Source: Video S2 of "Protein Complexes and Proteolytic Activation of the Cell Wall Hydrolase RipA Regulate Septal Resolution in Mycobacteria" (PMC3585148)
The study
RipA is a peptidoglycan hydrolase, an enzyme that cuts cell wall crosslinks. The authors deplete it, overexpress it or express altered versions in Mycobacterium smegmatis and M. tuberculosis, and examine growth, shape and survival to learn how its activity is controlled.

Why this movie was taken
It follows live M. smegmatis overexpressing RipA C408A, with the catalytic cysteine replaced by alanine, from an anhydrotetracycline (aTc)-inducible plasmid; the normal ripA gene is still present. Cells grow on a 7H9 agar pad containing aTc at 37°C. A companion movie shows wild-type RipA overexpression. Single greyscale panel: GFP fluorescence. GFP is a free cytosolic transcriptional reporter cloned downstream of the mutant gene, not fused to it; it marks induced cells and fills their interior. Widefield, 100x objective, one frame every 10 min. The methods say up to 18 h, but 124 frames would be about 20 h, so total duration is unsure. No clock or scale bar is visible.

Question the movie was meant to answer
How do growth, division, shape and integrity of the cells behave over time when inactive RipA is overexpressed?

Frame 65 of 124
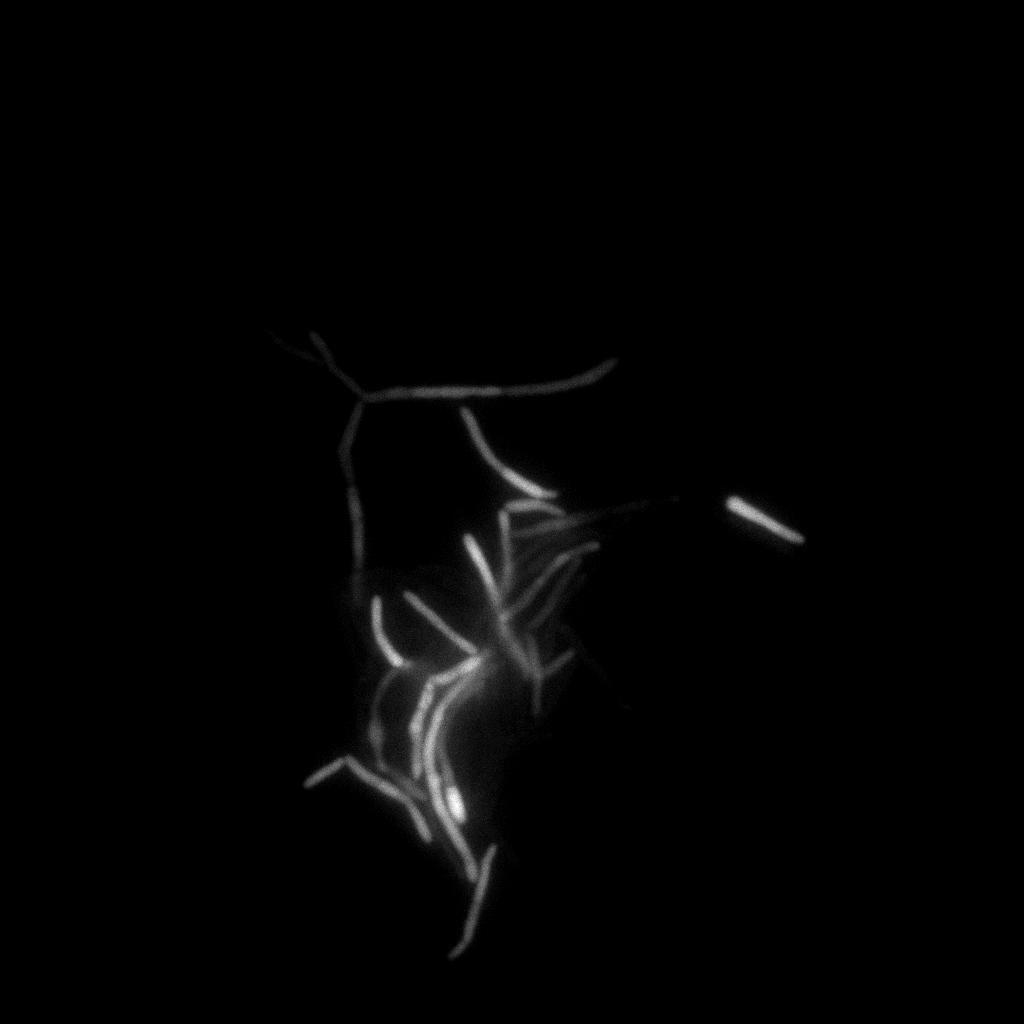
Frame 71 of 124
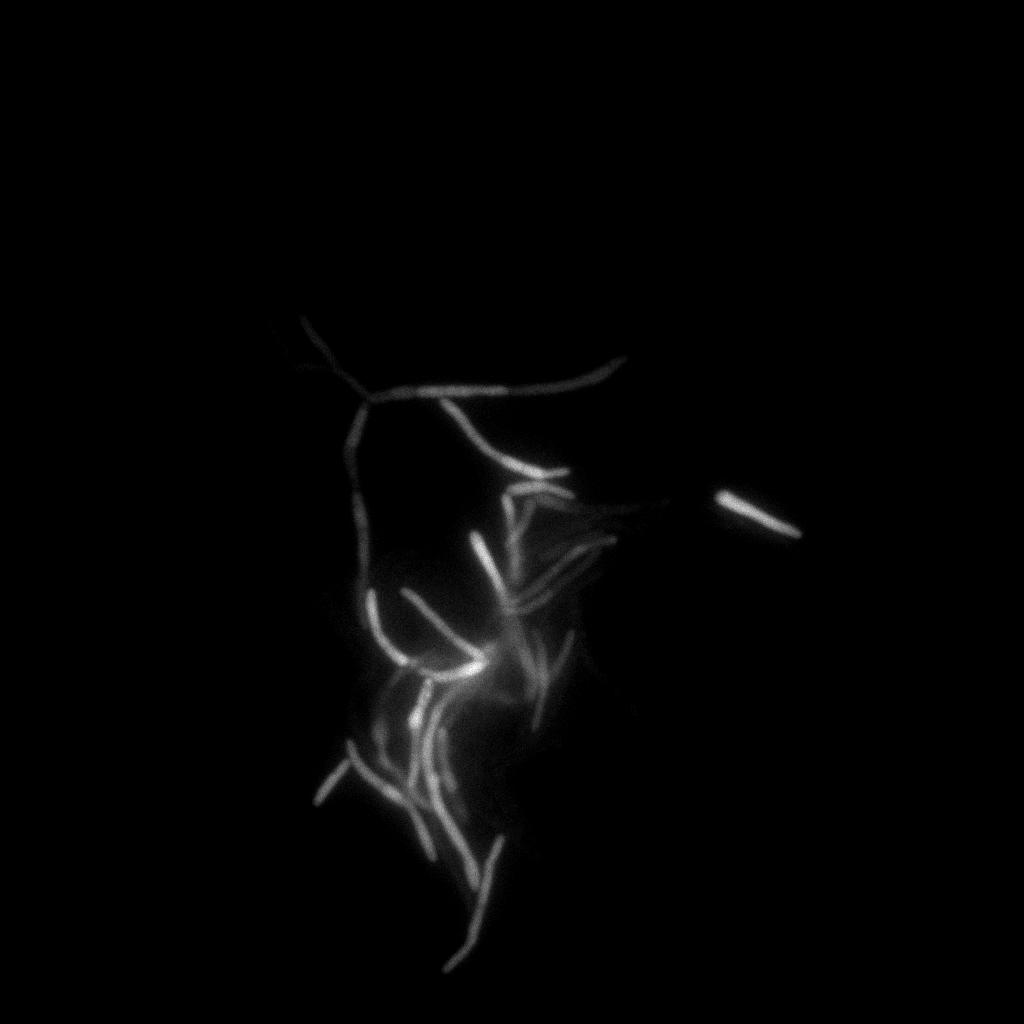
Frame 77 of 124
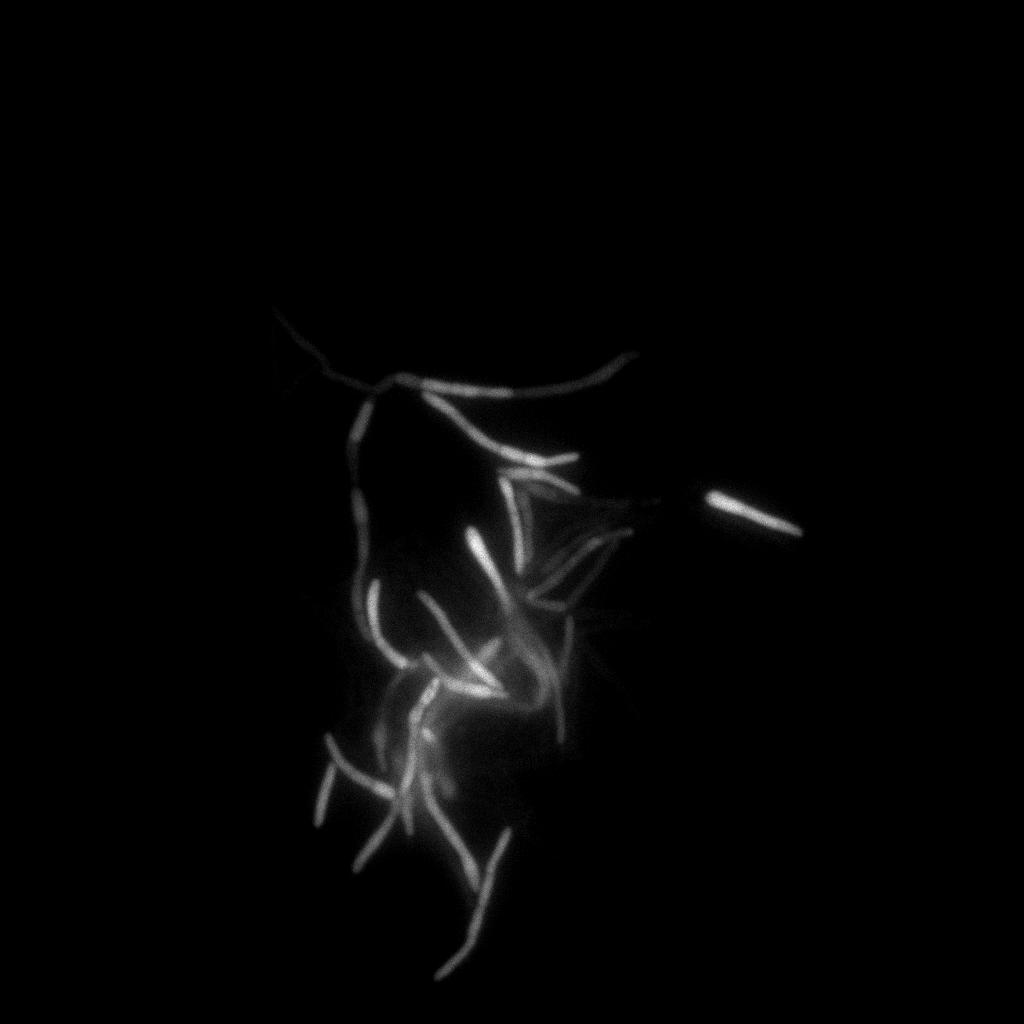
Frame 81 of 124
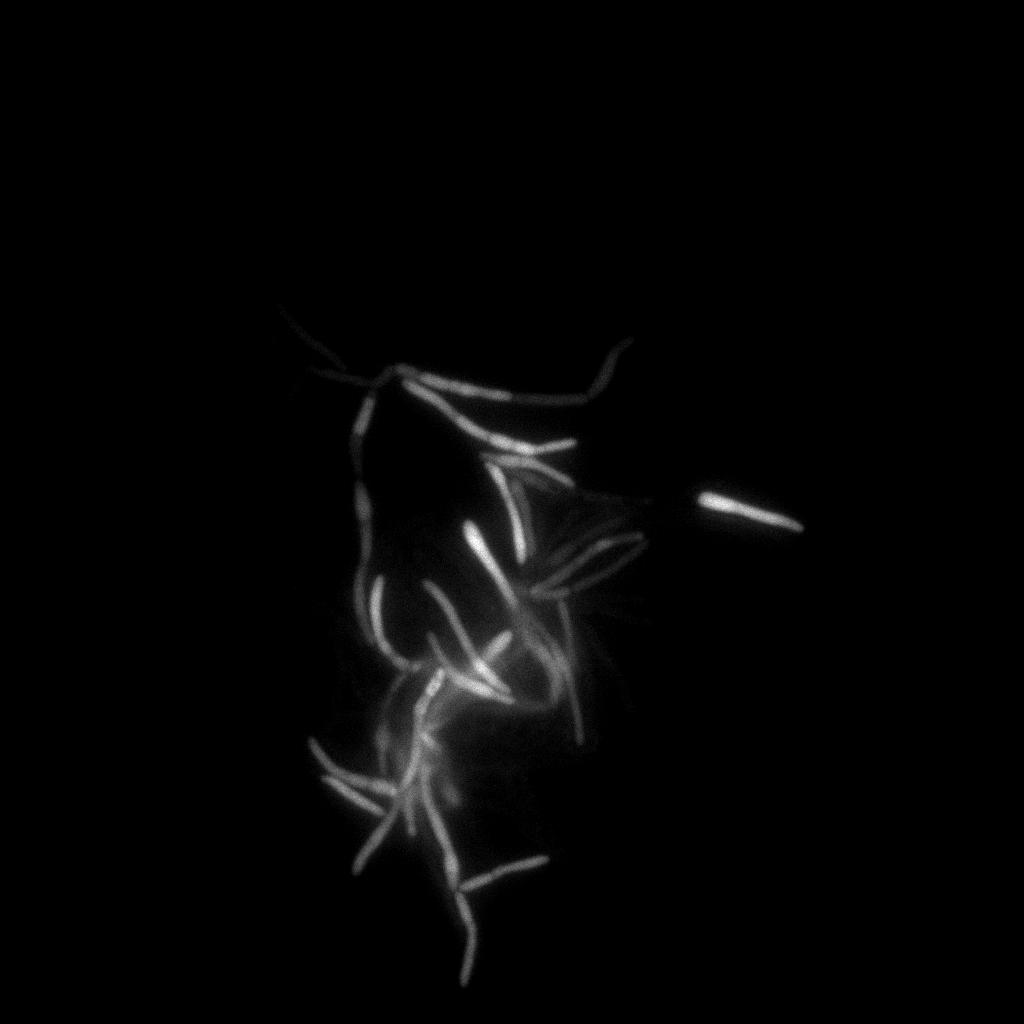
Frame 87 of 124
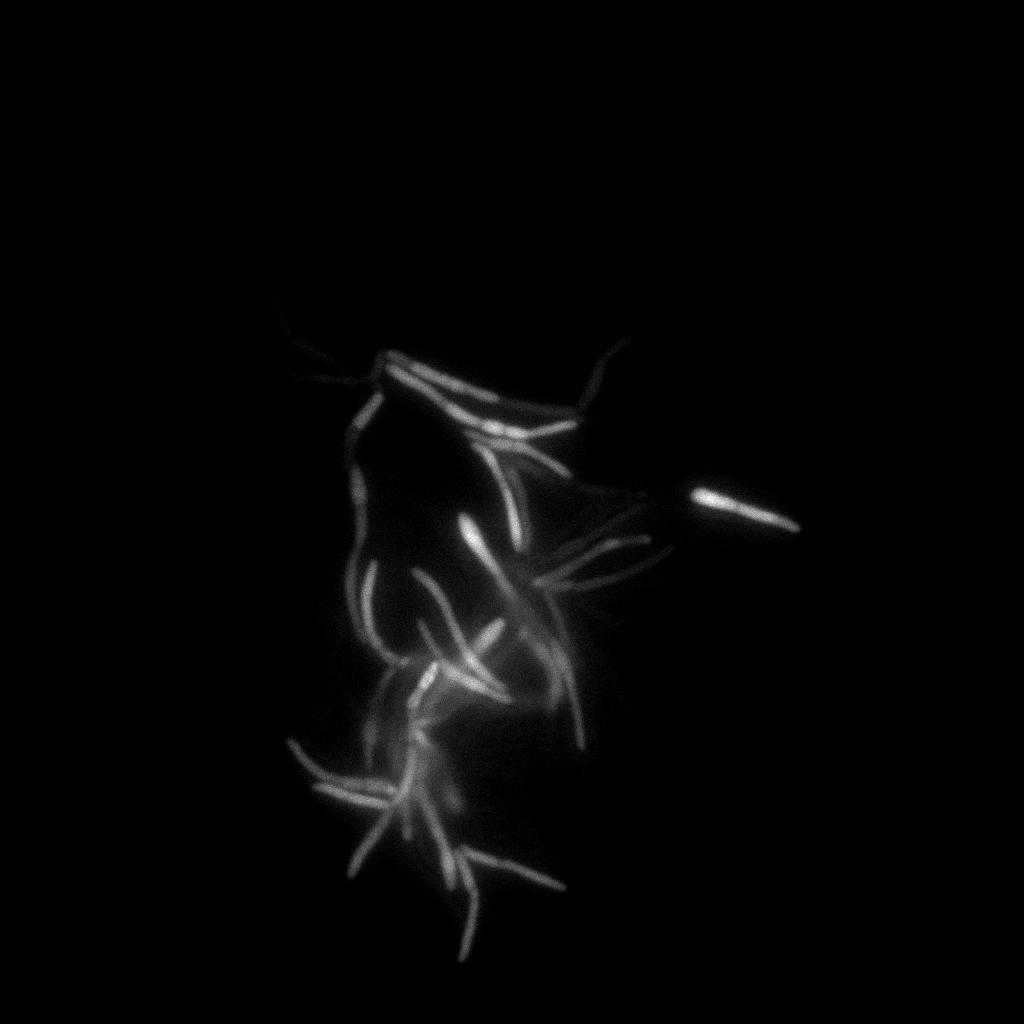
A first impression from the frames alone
The survivor's bulb forms at the end exposed by loss of its neighbour. Seen: the bright remnant is nearly a plain rod at frames 65-67. Its inner end, the one beside the lost compartment, then broadens and becomes its brightest part through frames 81-102, while the outer end stays slender. Established: a septum between two pressurised compartments carries roughly balanced pressure, whereas a pole must bear turgor alone. Inference: a septal wall exposed early or poorly remodelled could bulge outward. Extra inactive RipA could worsen this by interfering with remodelling. Misdirected new-pole growth or a tilted end are alternatives. This would give one bulge a specific origin, which the notes do not propose.

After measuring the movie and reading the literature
The bulge began before the neighbour burst
One bacterium that lost its chain neighbour swelled at the end facing the gap, but that end was already widening about four hours before the loss and did not widen faster just afterwards, so the loss did not start the bulge, though a later effect cannot be ruled out.

What cannot be shown comes first. The movie shows cytosolic GFP in one surviving cell; it has no wall label, z-stack, ablation or GFP-only control, so no cause of the bulge can be tested. What can be tested is order in time.

In bacteria that grow as unseparated chains, each cell is braced by its neighbours. The first reader saw a bright M. smegmatis cell overexpressing inactive RipA lose its neighbour at frame 65 and later swell at the end facing the gap, and proposed that exposing the septum made it bulge.

The swelling is real: 13.9 px at frame 66 to 15.8 at 102, while the outer end falls to 9.8 px. At frame 103 the bulb alone loses 42% of its signal and narrows, which argues against a tilted tip and suggests a separate compartment that lost some contents.

The timing does not fit exposure as the origin. At frame 65 the inner end is already 13.3 px wide against 10.6 px outside, and the belt runs back as one track to about frame 36. With the neighbour present it widened by 0.061 px per frame; in the 22 frames after its loss, by 0.004, not different from zero. The step at frame 65 ranks 26th of 54 frames, and the earlier trend predicts the next ten frames. Fast widening came only at frames 87-102, as a dark neck formed. The reader's own refuting condition is met.

Other ends are mixed. The end exposed at frame 41 on this chain stayed 10.2-10.7 px wide for 23 frames. The end across the same gap brightened before the loss, but its width was flat until frame 39 and rose by 0.5-1 px between frames 40 and 48; that is the best hint of an effect. A cell at the left swelled to about 18 px with no visible neighbour loss. With 3 exposed ends, a slow or late contribution cannot be excluded.

The plainest reading is the paper's: cells in C408A chains bulge and sometimes lyse. This very cell is in Fig 1D, unmarked. The authors suggest displaced native RipA; Fig S6A shows endogenous RipA reduced at high inducer, so the mechanism remains open. Bulging at new poles and beside septa is known from LAM-deficient M. smegmatis. The companion movie could not test the idea.

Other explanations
1. Exposure starts the bulge (reader's idea): under 5%. Test: width before frame 65. Came out against it.
2. Exposure later adds to a bulge already under way: about 15%. For: frames 87-102 are fastest; the other end facing the compartment lost at frame 41 has a flat median width (11.0-11.25 px, frames 32-39), 11.5 at frames 40-41 and 12.0 by 47-48 (a different width measure in a check gave 12.5 to 13.5). Its brightness rose from 69 to 121 before the loss (frames 32-40), and the rise is only 0.5-1 px. Against: no step and no acceleration at frames 65-86; the slender exposed end. That control lasts only 23 frames and this cell too was nearly flat for 22, so a slow effect is not excluded. Ablation is needed.
3. Tilt or defocus of the inner end: about 5%. Against: outer end stays narrow; at frame 103 the bulb alone loses signal and narrows. A z-stack is missing.
4. A new septum makes the inner part a separate swelling compartment (contributes to frames 87-102): about 50%, compatible with the best explanation. For: neck from about frame 88-94 and independent behaviour at 103. No membrane dye.
5. Misdirected new-pole growth: cannot be told from wall weakness without a wall label.

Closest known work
Nearest: PMC3585148 (source; passages and figures opened): same strain, same movie, bulging and lysis. Left as new: only the timing of one bulge relative to its neighbour's loss, which speaks against a causal link.
PMC10928101 (passages opened): LAM-deficient M. smegmatis loses rod shape at new poles and beside septa; overexpressing PonA1, described as an inhibitor of RipA/RpfB, restores the rod. Same site; different perturbation, no neighbour loss.
PMC6231781 (passages opened): cells lacking L,D-transpeptidases bleb in ageing wall, prevented by high osmolarity. Same turgor-on-weak-wall idea; different enzyme.
PMC4557339 and PMC12607732 (excerpts only, not opened): S. aureus septum reshaping and mechanics.
No retrieved paper tests bulging of a mycobacterial septum after its neighbour lyses.

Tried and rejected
Exposure as origin, by width over time. The 0.4 px mean step across frame 65 in a check was driven partly by frame 68 and did not stand out in the placebo test. My earlier reading that the other end at frame 41 was already widening was wrong: its brightness rose first, its median width only from frame 40. A check used wrong boxes and is discarded; in a check the 'lower' box and 'left' frames 57-60 jumped between cells and are not used. Axis tracking ran into other cells past the tip at frames 67-69, 75, 78, 85-86 and 88; that signal is ignored. S1 was rejected as a control.

